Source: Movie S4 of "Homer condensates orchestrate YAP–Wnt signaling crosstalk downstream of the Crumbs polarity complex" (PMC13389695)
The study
The authors study Homer scaffolding proteins in cultured epithelial and cancer cells, how two binding partners (PATJ, a Crumbs polarity complex component, and FRYL, an NDR kinase scaffold) affect where Homers are in the cell, and how this relates to YAP and Wnt signalling.

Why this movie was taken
To follow Homer1 and PATJ together in living cells during hyperosmotic stress. Human 293T cells stably expressing GFP-Homer1 (green) were transfected with full-length mCherry-PATJ (red) and imaged live by fluorescence microscopy. Stress is made by adding sorbitol (0.4 M in the methods); the matching figure also includes sorbitol washout, but the first and last frames carry no mark of when solutions were changed. Three panels show the same field: left, merge; middle, GFP-Homer1; right, mCherry-PATJ (labelled PATJ FL). 17 frames; the printed clock runs from 00:00 to 01:20, units not stated (hours:minutes or minutes:seconds). Scale bar 5 µm.

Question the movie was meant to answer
Does the distribution of GFP-Homer1 and mCherry-PATJ change during the osmotic treatment, and if so how, where and when, and do the two proteins behave alike?

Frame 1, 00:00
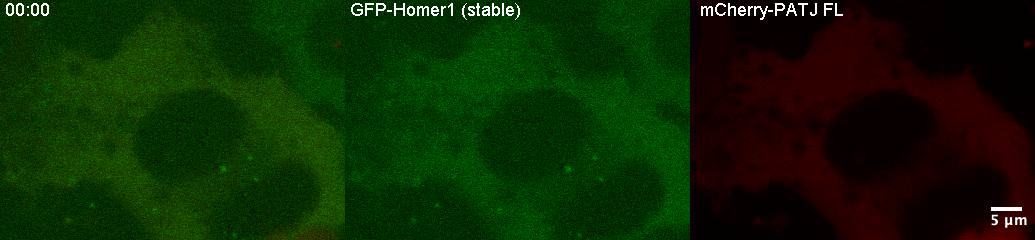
The two proteins filmed here are scaffolds, built to hold several partners at once. From other work, Homer1 binds proline-rich motifs through its EVH1 domain and works as a tetramer (PMC11237882). Mammalian PATJ carries an L27 domain that joins it to PALS1 in the Crumbs complex, followed by ten PDZ domains (PMC9006659). In polarised epithelia PATJ concentrates at the apical junctions (PMC9674336), but 293T cells polarise poorly, so an overexpressed pool can remain in the cytosol. Sorbitol draws water out of cells, shrinking them and crowding their proteins, which can push multivalent scaffolds to cluster or condense; the experiment asks whether Homer1 and PATJ respond together.

For now both proteins are mostly dispersed. mCherry-PATJ fills the transfected cell's cytoplasm smoothly, sparing the large oval nucleus and small round gaps that are probably vesicles or other organelles, with no clear enrichment at the cell edge. A second nucleus-like oval lies within the same PATJ outline, so the cell may be binucleate or overlap another cell. GFP-Homer1 is also mainly cytoplasmic, and both proteins are low in the nucleus. Homer1 extends into neighbours with little or no PATJ, and already forms a few small puncta, mainly between the two nuclei, without obvious PATJ counterparts. The even cytoplasm resembles an unstressed state, although the frame cannot show whether sorbitol is already present.

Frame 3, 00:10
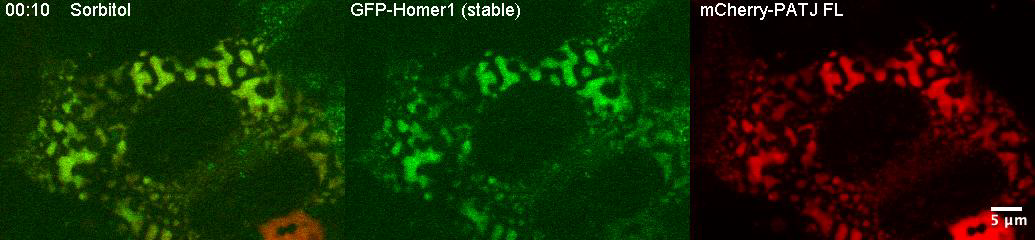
Hyperosmotic stress has driven both scaffolds from a dispersed pool into dense shared assemblies. The sorbitol label first appears here, so the even cytoplasm at 00:00 was the pre-stress state; it was still even at 00:05, placing the switch within one sampling interval. Homer1 and PATJ now fill matching droplets and branched patches around the nucleus, while the cytoplasm between them is depleted and the nucleus stays excluded. That depletion argues against simple concentration by shrinkage and suggests crowding-driven phase separation, which in other cells is fast and reversible (PMC7948973). Packed organelles could also carve the pattern: in yeast, similar instant foci were proposed to be pockets squeezed between firmer parts of the cytosol (PMC6679407).

The two proteins overlap but not in fixed proportion: at the margin beyond the second nucleus the assemblies hold roughly a quarter less Homer1 relative to PATJ. Neighbours differ too. Where PATJ is undetectable, Homer1 forms only fine puncta; a weakly PATJ-expressing neighbour forms small PATJ droplets with little Homer1; and a strongly PATJ-expressing, Homer1-poor neighbour shows one large dense PATJ mass enclosing voids. Body size follows PATJ more closely than Homer1, so PATJ probably promotes the larger assemblies, although each protein can cluster without much of the other. Overlap alone does not show direct binding.

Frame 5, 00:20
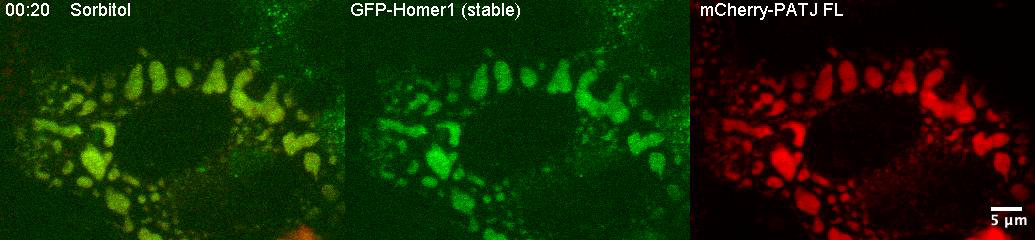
The shared Homer1-PATJ assemblies are coarsening: they formed quickly under sorbitol and now reorganise more slowly into smoother, larger bodies. Branched patches along the nucleus, on the side away from the second nucleus, have resolved into separate ovals by 00:15. By 00:20 the largest patch has joined a neighbouring oval into a crescent, growing from about 23 to 34 µm², and the elongated assembly at the nearer end of the nucleus has become a compact, heart-shaped mass. This fits liquid-like condensates merging and reducing their surface, although movement through the focal plane could also alter outlines. Bars and crescents persist, so relaxation is incomplete, probably because the material is viscous or organelles confine it.

Homer1 and PATJ change shape together, as expected of components of one body, and their proportions are evening out from both directions: Homer1 rises relative to PATJ at the margin that was PATJ-rich at 00:10, while PATJ rises relative to Homer1 elsewhere. Exchange through the surrounding cytoplasm or mixing on contact would do this. The PATJ-free neighbour still shows only fine Homer1 puncta and the weakly PATJ-expressing one only small PATJ droplets, consistent with PATJ promoting large bodies.

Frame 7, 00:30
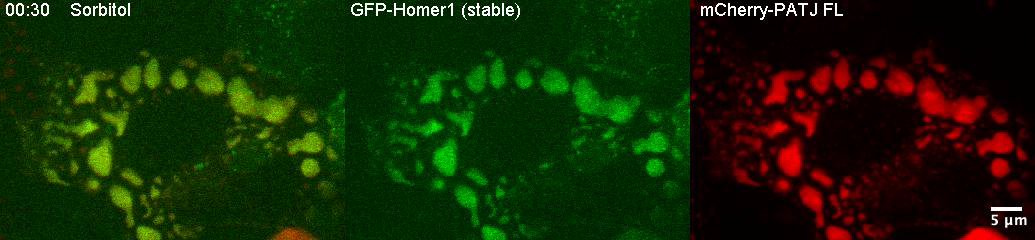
The Homer1-PATJ bodies keep behaving like a slow, viscous liquid, with surface tension filling in notches and drawing in projections. The heart-shaped mass beside the nucleus lost its cleft by 00:25 and is now a single teardrop of almost unchanged area, the triangular body along the nucleus became a smooth oval, and a tailed body at the margin beyond the second nucleus rounded into a near-circle. Near the side facing the weakly PATJ-expressing neighbour, separate small bodies appear to have joined into an arch by 00:25 and then into a larger patch by 00:30, which supports coalescence, although out-of-plane movement remains possible.

Relaxation is uneven: the branched crescent filled in to a two-lobed body that still has a waist, and an angular body stays wedged against the nucleus. Organelles or the cytoskeleton probably confine these, or the material is partly gel-like. Homer1 follows PATJ through each change, so the two scaffolds still move as one material. The PATJ-free neighbour keeps only fine Homer1 puncta.

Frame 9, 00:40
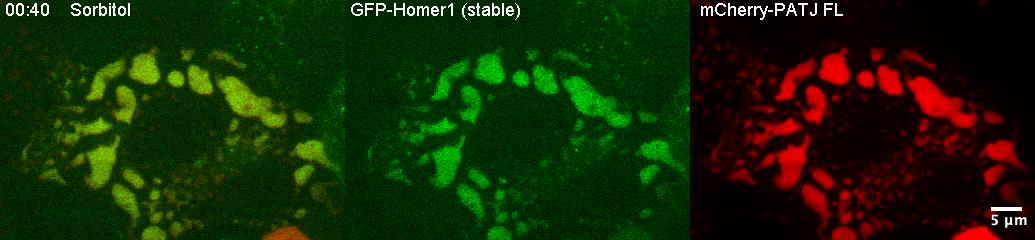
The Homer1-PATJ condensates are still merging, but forces from their surroundings now seem to compete with surface tension. Two neighbouring ovals along the nucleus, about 8 µm² each, became one broad body of 18 µm² by 00:35, which was more compact by 00:40: the clearest fusion so far, and fairly fast for such large bodies. The two-lobed body also partly lost its waist, while an open bay appeared at its far end.

Other bodies moved away from roundness. The teardrop beside the nucleus lengthened and grew a pointed horn with concave edges, and the angular body against the nucleus became a C around a dark gap. Wetting of a membrane, or squeezing by organelles, the nuclear envelope or cytoskeleton, could sharpen them; in model systems, condensates that wet membranes do take on curved, non-spherical shapes (PMC10203268). But the teardrop also gained nearly half its area and the C nearly doubled, so incomplete fusion with smaller bodies, some perhaps from outside the focal plane, is an equally good explanation.

Fine PATJ puncta with fainter Homer1, present between the two nuclei since sorbitol arrived, are somewhat more evident. In the large bodies, both scaffolds still deform together.

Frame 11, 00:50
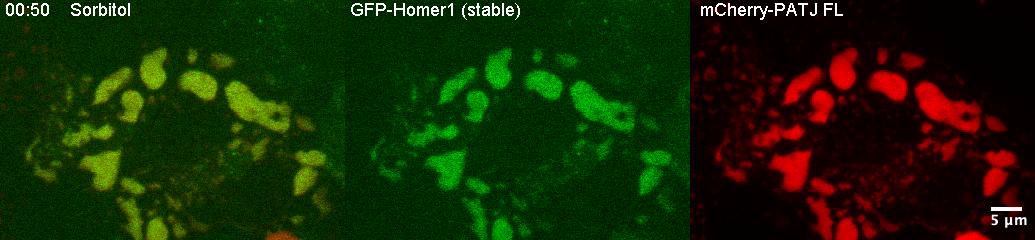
The Homer1-PATJ condensates are still fluid enough to fuse. Along the nucleus, a small round droplet and the oval beside it were still separate at 00:45 and formed a single smooth bean by 00:50. The bean's area, about 20 µm², equals the sum of its two parents (6 and 14 µm²), and no droplet is left alongside. Joining and rounding with area conserved within one sampling interval is strong evidence for liquid-like coalescence. The bean's concave side faces the nucleus, so the nuclear envelope probably moulds it.

The pointed horn on the body beside the nucleus shrank and was gone by 00:50, so that sharpening was transient; the body is now a blunt triangle with a straight nuclear-facing edge, still apparently confined. The C-shaped body drew into a round head with a small foot. In the largest body, the bay open at 00:40 had nearly closed by 00:45 and is now a round gap lacking both scaffolds, probably a vesicle or other organelle that the condensate has wrapped.

The PATJ-free neighbour's Homer1 puncta have thinned to a few, through merging, dissolution or focal drift. Homer1 and PATJ fused and reshaped together throughout.

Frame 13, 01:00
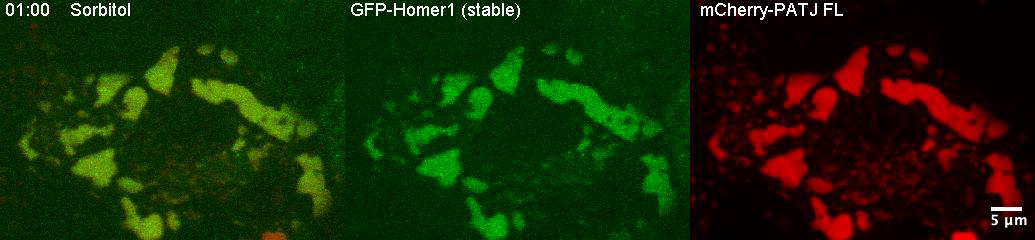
The Homer1-PATJ condensates are fusing on a larger scale, but the products now spread along their surroundings instead of rounding up. The bean along the nucleus, still separate at 00:55, had joined the largest body by 01:00 as a continuous curved band of about 58 µm², close to the 61 µm² of the two before fusion. Two bodies on the opposite flank of the nucleus also joined into a U, and two that were in contact at the margin beyond the second nucleus merged into one irregular mass. Both scaffolds bridge these junctions together, consistent with a shared fluid material.

The band keeps notches and undulations, probably because relaxation is slow and the nuclear envelope or packed organelles confine it. Nearby, a rounded body with a small projection became a straight-edged wedge without visible fusion and with little change in area, which surface tension alone would not produce; squeezing, wetting or a change of focus could. The gap in the largest body persists but is shallower in PATJ.

Fine PATJ puncta are more evident between the nuclei and now also appear over the main nucleus, where PATJ signal has more than doubled since early stress. The focal plane has probably slid toward cytoplasm over or under the nucleus, which cautions against reading the rise in puncta as new assembly.

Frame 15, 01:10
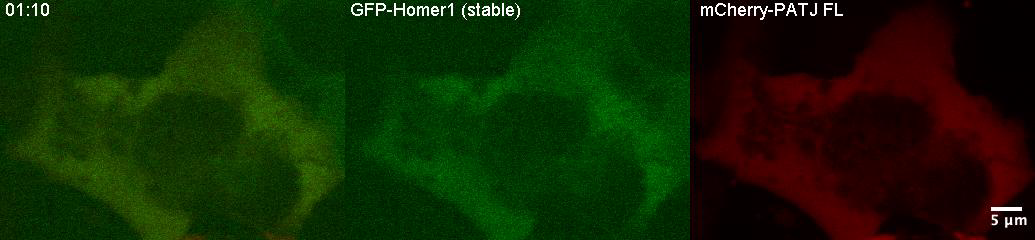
The large Homer1-PATJ condensates have dissolved, and both scaffolds are back in a dispersed cytoplasmic pool. At 01:05 they were still dense: a small body had joined the end of the curved band, two droplets near the nucleus had become a short bar, and the wedge had rounded again, so its sharpening was temporary. By 01:10 the sorbitol label is gone, probably marking washout, and the large bodies and fine PATJ puncta have disappeared.

Water re-entry probably diluted the crowded cytoplasm below the concentration needed for phase separation, letting weak multivalent contacts come apart. The visible cell area is still smaller than before stress, and dispersed PATJ is about one and a half times and Homer1 slightly above its pre-stress level, so swelling may be incomplete; a changed focal plane could contribute. Strong PATJ bleaching is unlikely.

The two proteins differ slightly. PATJ is nearly even, while Homer1 is stronger where the band and marginal bodies lay than in the lobe, suggesting slower remixing or small unresolved clusters. Both look higher over the nucleus than at the start, probably from out-of-plane cytoplasm, though nuclear entry is possible.

Such rapid reversal argues against an irreversible gel. Which scaffold left the bodies first is not resolved.

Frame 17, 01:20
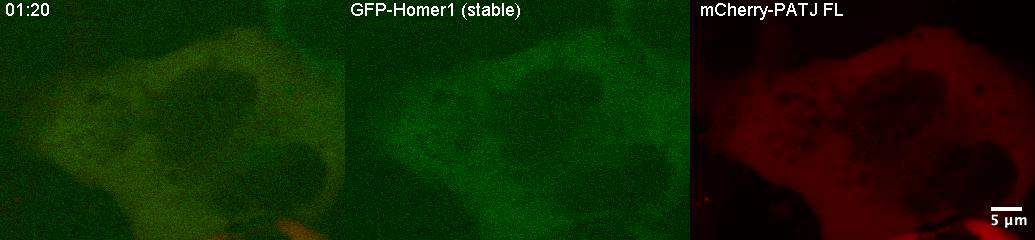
Homer1 and PATJ stay dispersed after the probable sorbitol washout, and the cell is still recovering its shape. Its visible area grows through both intervals; the notch between the lobe and the cell's side is still a sharp step at 01:15, and by 01:20 that margin is a smooth, convex arc. Continued swelling with cortical rearrangement would do this, although spreading or focal drift could contribute.

Large-body dissolution came first and fast, whereas Homer1 evened out more slowly: its stronger patches near the nucleus and margin weaken by 01:15 and are largely gone by 01:20, when its spread across the cytoplasm is no greater than before stress. The cluster of scaffold-free gaps, probably vesicles, becomes sparser, leaving scattered round ones. From 01:10 to 01:20 Homer1 falls by about a fifth and PATJ by about a tenth, consistent with dilution into a swelling cell. PATJ still stays about a third above its pre-stress level, so bleaching of PATJ cannot account for much.

No condensates re-form, so assembly appears to require continued osmotic stress. In the main cell Homer1 and PATJ condensed, fused and dispersed together at this sampling, apart from Homer1's slower evening, supporting shared reversible condensates without proving direct binding.

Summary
Homer1 and PATJ are multivalent scaffolds that behave here as a reversible, stress-controlled material. At 00:00 and 00:05 both are dispersed in the cytoplasm and low in nuclei, apart from a few small Homer1 puncta. By 00:10, with the sorbitol label on, they have gathered into shared dense bodies and depleted the cytoplasm between them. Water loss probably crowds the proteins past a threshold for phase separation. From 00:15 to 01:05 these bodies coarsen: those bright enough to outline fall from about 38 to 16 while the largest grows from about 22 to 67 µm². Neighbours merge by 00:35, a droplet and an oval fuse by 00:50 with their areas adding up, and a curved band forms beside the nucleus by 01:00. Many stay angular or elongated, so surface tension probably competes with the nuclear envelope, organelles or cytoskeleton. By 01:10, after the label disappears, the bodies have dissolved. Homer1 stays patchy for longer than PATJ and evens out by 01:20, while the cell regains area and a smoother outline. Assembly and dissolution each take less than one sampling interval, whereas coarsening continues throughout the stress.

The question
Yes: both proteins redistribute, and in the main co-expressing cell they behave largely alike. They move from dispersed cytoplasm (00:00) into overlapping perinuclear and peripheral bodies (00:10 to 01:05), then disperse again (01:10 to 01:20). The movie answers where and when clearly, at five-unit resolution. They are not identical: Homer1 has its own puncta at the start and in a PATJ-free neighbour, a weakly PATJ-expressing neighbour has PATJ droplets with little Homer1, the Homer1-to-PATJ ratio in the bodies drops by about a quarter between 00:10 and 00:30, and Homer1 is patchier just after dissolution. Which protein moves first is unresolved. Overlap does not prove binding, fusion without photobleaching recovery only suggests liquidity, focus drifts relative to the nucleus, and one well-framed overexpressing cell with a few partly visible neighbours cannot establish how general the response is.

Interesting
1. Body size follows PATJ. The PATJ-free neighbour forms only fine Homer1 puncta, the weak PATJ expresser small droplets, the main cell large bodies, and a strongly PATJ-expressing, Homer1-poor neighbour one large dense mass. In the study's GFP-Homer1-only movie (Movie S1), Homer1 makes many fine puncta that coarsen into fewer, brighter ones, without networks. PATJ may lower the threshold for condensation or drive growth itself. Moderately sure, since neighbours are partly out of view and Homer1 levels differ. Test: titrate PATJ at matched Homer1, delete its Homer-binding region, and repeat without Homer1.

2. The bodies fuse yet sharpen, bend along the nucleus and wrap a round gap, which formed when an open bay closed between 00:40 and 00:50. They may wet membranes or be squeezed by shrunken surroundings; some sharpened bodies also gained area, so unfinished fusion is possible. Fairly sure of the shapes, unsure of the cause. Test: three-dimensional imaging with nuclear envelope, ER and vesicle markers, actin or microtubule disruption, and photobleaching recovery.

3. After washout no Homer1 puncta are evident, not even those seen at 00:00, whereas in Movie S1 many Homer1 puncta outlast washout. Co-condensing with PATJ may leave Homer1 in a more fully reversible state. Low confidence, because focus shifts, imaging differs and each movie follows few cells. Test: track residual puncta in z-stacks through repeated sorbitol cycles with and without PATJ, with unstressed controls imaged equally.

